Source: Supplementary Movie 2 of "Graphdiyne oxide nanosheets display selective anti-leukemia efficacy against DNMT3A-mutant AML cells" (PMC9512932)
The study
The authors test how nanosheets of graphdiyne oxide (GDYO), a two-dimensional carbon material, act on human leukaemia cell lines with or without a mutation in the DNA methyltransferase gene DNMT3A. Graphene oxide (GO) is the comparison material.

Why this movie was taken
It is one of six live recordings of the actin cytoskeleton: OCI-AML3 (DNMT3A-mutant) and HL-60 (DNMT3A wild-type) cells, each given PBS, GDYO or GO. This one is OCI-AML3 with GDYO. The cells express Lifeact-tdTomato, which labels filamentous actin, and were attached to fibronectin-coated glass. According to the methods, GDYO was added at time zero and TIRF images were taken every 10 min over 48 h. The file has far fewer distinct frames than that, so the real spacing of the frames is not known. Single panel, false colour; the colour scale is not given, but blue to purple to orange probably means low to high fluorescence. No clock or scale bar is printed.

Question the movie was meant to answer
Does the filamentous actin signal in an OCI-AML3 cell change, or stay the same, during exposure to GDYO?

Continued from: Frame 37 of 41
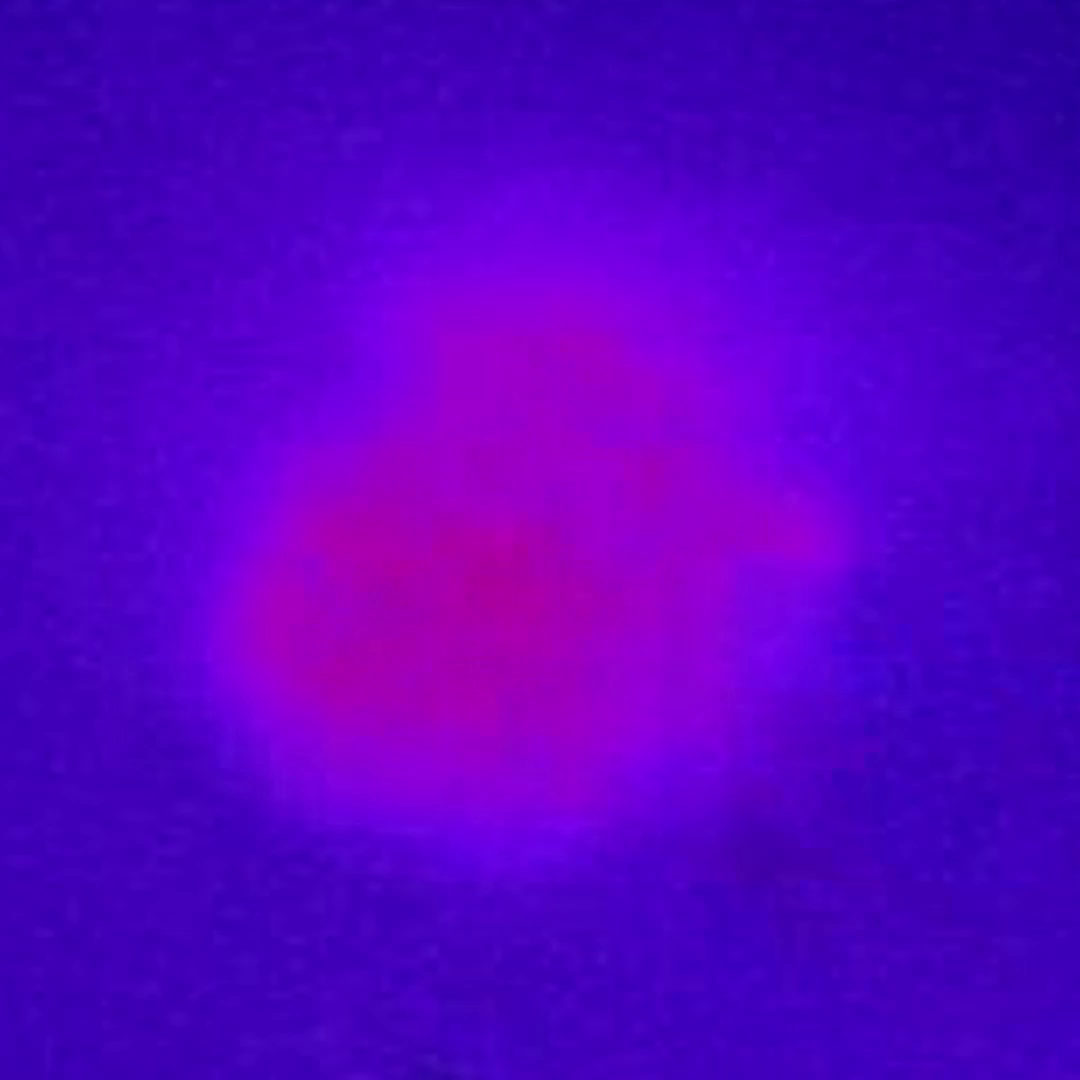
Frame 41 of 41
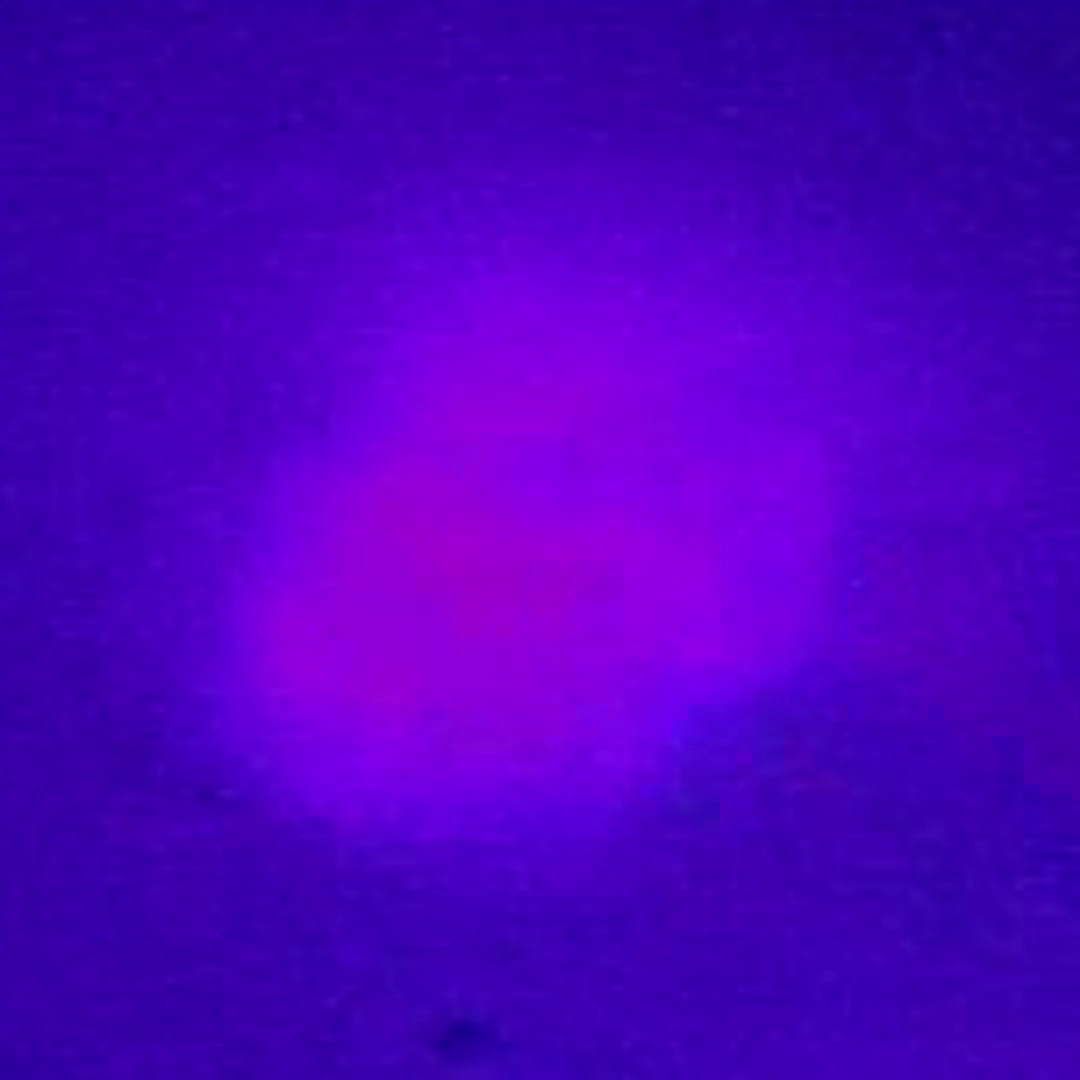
The cell ends the recording with its lowest Lifeact signal, still on the fibronectin and in one piece. Signal eases slowly until the last frame, when the central F-actin patch fades and the cell looks more uniform. The rim softens in that same step and the surrounding glow dims in proportion, so defocus and a general loss of light, rather than further filament loss, could account for much of it.

The side lobe broadens from a point into a blunt flank, and the notch in the neighbouring margin, present in faint form before, stands out again in the last frame. This weakens my idea of a fixed attachment at the lobe and suggests the weakened cortex can still change shape, actively or passively.

Over the whole movie, the displayed basal F-actin signal falls by about three quarters above background in this GDYO-treated cell, mostly in one abrupt step. The PBS-treated OCI-AML3 cell keeps its signal and the GO-treated one loses much less, so the fall is not usual for these cells. That fits a GDYO effect on actin, but the comparison is one cell per treatment, and bleaching, probe loss and detachment remain possible.

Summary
This OCI-AML3 blast is held on fibronectin and shaped by a thin cortical actin network, in which Arp2/3 and formins build filaments, cofilin-type severing removes them and myosin II adds tension. Leukaemia-cell contacts are dynamic and not tied to actin fibres (PMC7834095). Lifeact-tdTomato reports the F-actin that lies within TIRF reach of the glass.

The movie gives order but not reliable hours, and its first 24 frames hold only two images. Between these the cell turns by about 12° while its F-actin signal stays strong. By frame 25 the signal has dipped modestly, with the adherent footprint preserved. The cell then rocks on the glass: about 28° the other way at frame 26, about 15° further at frame 31, and about 20° back at frame 32. Lifeact declines gradually to frame 30, falls more sharply at frame 31 and drops by about half from frame 31 to 32. Signal then stays low and is lowest at frame 41. The cell remains in place without visible fragmentation, so it loses basal actin signal far more than footprint. Its viability is unknown.

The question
The filamentous actin signal changes: it falls by about three quarters above background during GDYO exposure and does not recover. Frames 1 and 25 show a strong signal, frame 31 a weaker and patchy one, frame 32 the steepest loss, and frame 41 the lowest level. The companion recordings help. The PBS-treated OCI-AML3 cell keeps its signal, and the GO-treated one loses roughly a tenth, then about a quarter in a soft last frame. All three HL-60 cells, including the PBS one, fade slowly by about a quarter to a third, so a slow decline is not specific to GDYO; the abrupt fall here is seen in no other recording.

The movie answers clearly whether signal changes in this cell, but only partly whether filaments are lost. The glow around the cell drops in step with it at frames 31, 32 and 41, which fits whole-cell probe loss, bleaching or weaker illumination as well as actin loss. With one cell per treatment, the cause cannot be firmly assigned to GDYO or to mutant DNMT3A.

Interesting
First, the cell rocks back and forth rather than pivoting steadily. It turns before any signal is lost, its largest turn costs little signal, and the PBS cell turns by 12 to 30° without fading. Turning therefore probably reflects dynamic adhesion rather than actin failure. I am confident of the movement, but not of how contacts release. Interference reflection with labelled β1 integrin would show this.

Second, cell and surrounding glow lose about the same half at frame 32, whereas the gradual loss up to frame 30 is confined to the cell. The early phase fits local actin loss or lifting; the late step looks like a loss of total fluorescence or of light. The pattern is fairly clear, its meaning uncertain. A free cytosolic fluorescent protein and a fluorescent reference bead would separate these, and phalloidin staining would test the filaments.

Third, the cell keeps a broad footprint after most signal is gone. Residual cortex or other scaffolding may hold it, or the cell may be dying and leaking probe. I cannot choose between them. A viability dye and annexin V would test this.

